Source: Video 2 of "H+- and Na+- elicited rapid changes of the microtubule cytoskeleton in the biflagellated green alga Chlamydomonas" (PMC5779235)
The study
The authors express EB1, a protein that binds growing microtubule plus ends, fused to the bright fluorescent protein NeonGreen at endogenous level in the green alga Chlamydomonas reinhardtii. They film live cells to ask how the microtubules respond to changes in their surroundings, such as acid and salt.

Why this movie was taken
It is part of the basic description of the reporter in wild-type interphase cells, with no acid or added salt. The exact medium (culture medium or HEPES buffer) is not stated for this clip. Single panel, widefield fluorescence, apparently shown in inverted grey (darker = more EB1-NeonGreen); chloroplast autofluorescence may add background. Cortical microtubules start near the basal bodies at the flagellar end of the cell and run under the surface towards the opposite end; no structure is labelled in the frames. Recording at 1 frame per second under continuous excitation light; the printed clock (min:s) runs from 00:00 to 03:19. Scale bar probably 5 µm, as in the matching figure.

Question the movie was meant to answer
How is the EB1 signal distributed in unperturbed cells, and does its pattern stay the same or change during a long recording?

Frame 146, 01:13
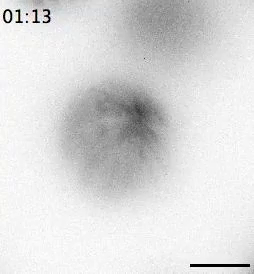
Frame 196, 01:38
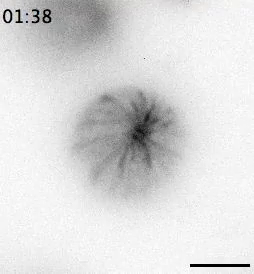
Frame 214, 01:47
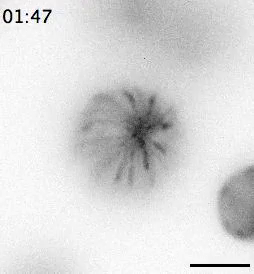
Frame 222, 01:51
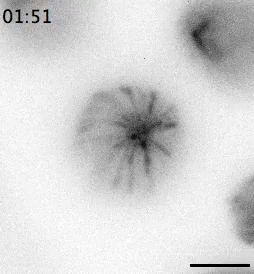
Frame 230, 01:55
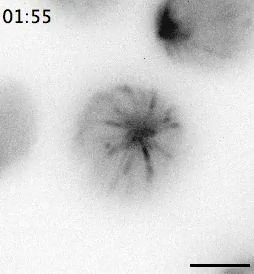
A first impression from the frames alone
One unperturbed cell switches from fine, nearly fixed EB1 streaks to many outgoing comets. Frames: from 00:00 to about 00:35 the streaks are thin, faint and hold their places. By 01:25-01:38 thick, short EB1 segments radiate from the focus and move out in several directions at about 0.13-0.17 µm/s (assuming a 5 µm bar), with little change in whole-cell signal. Established: EB1 normally marks growing plus ends. Inference: EB1 redistributes from lattice or soluble pools onto tips as most of the array starts growing, or grows faster, within roughly 15-30 s. This happens without added acid or salt. Recovery from mounting, a light effect, a spontaneous pH or ion change, or a two-state array are all possible. Rolling and blur from 00:37 to 01:20 hide the exact onset.

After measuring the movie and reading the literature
Algal microtubules resume growth after a frozen spell
In one untreated green algal cell the reporter EB1 first marks faint, motionless microtubules and then, about a minute and a half into filming, gathers into bright tips that move outward; this is a real change, and the movie's own paper already reports it as the transient 'bird cage' pattern.

What could not be tested comes first. No neighbour can be followed across the change, there is no tubulin, pH or calcium channel, and illumination is not logged. The cause is therefore open, and the claim rests on one cell in one movie.

A cell whose microtubules have stopped growing should show EB1 faintly along fixed lines; a growing array should show bright tips moving away from the basal bodies. The central cell does one and then the other. For the first 34 s its lines are thin and stay put: kymographs show vertical lines, temporal variance is 0.13 of static variance, and there is no outward bias. From 86 s the same measurements give slanted outward tracks, a ratio of 0.5-0.8 and a clear outward bias: 18 of 24 and 30 of 43 tracks, against 1 of 9 before. Fine contrast triples while the cell mean moves by a few per cent, so the signal is redistributed and not simply brighter.

Focus was the serious objection, as the cell blurs at about 45-78 s. Fine lines are resolved at the start, however, and late images that I blurred, dimmed and made noisy still scored as outward motion. Dense comets of the later kind were not hidden in the first 34 s. Sparse or faint growth is less well excluded, and 57-73 s has a very weak outward component.

'Grows faster' is not supported: median late speeds, 5.6 and 7.5 µm/min if the bar is 5 µm, are those the paper plots for control cells. I also asked whether neighbours change together. Late ones carry thick comets by eye, but the early upper neighbour looked fixed with one registration and not with another, so I do not claim synchrony.

None of the five other movies shows the same spontaneous recovery. Video 3 shows light turning comets into fixed lines, with a clear return after one of three dark intervals. Low acid gives a bird cage with comets. Recovery from an acid bath ends in freezing. That these states share a mechanism is inference.

The source paper reports the event itself: it cites this movie, titles it a transient bird-cage pattern, shows it in Figure 1f1, and says comets return automatically after about a minute. It suggests fluctuating intracellular conditions and elsewhere calls the episode light-induced.

Verdict: a real observation, already in the source paper. Only the numbers for this clip are added. Several immobilised cells filmed together with logged illumination would test the trigger.

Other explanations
1. Focus or tilt artefact (about 0.05). For: drift out of focus at about 45-78 s and a changed tilt. Against: thin lines are resolved at 0-34 s, and degraded late data still score as outward motion. A tilt test on a cell of constant growth cannot be run here.
2. Triggers, all untested. Light history (about 0.3): in Video 3 light drives arrest, but here recovery happens under continued imaging, the opposite sign. Mounting or local pH/ion change in the medium (about 0.3): the fixed pattern is present at time 0, and 5 mM acid gives a bird cage; against, the authors say comets precede the bird cage in such recordings. Cell-private ion fluctuation, the authors' view (about 0.35): my neighbour tests do not decide for or against it. Two-state array with no trigger (about 0.05).
3. Bleaching or display scaling: rejected, since contrast triples while the cell mean moves only a few per cent.

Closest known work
PMC5779235 (opened; source paper): same clip and same bird-cage-to-comet recovery. Left over here: only the kymograph numbers and speeds for this cell. PMC3672205 (opened): VEGF lengthens EB1 comets and gives complete lattice staining in nearly 20% of endothelial cells; similar tip-versus-lattice redistribution, but growth-factor driven and in immunofluorescence. PMC10199041 (abstract only): Plasmodium EB1 decorates the lattice; no switch. Six searches returned no other Chlamydomonas report.

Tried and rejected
Field-wide synchrony: first thought likely from a check, then withdrawn as unproven after the second registration. Plateau-relative outline segmentation failed when the hub brightened, replaced by an absolute threshold. Whole-cell persistence is noisy where the cell rolls, so registered polar kymographs were used. Radial cross-correlation without subtracting the static part was dominated by fixed structure.

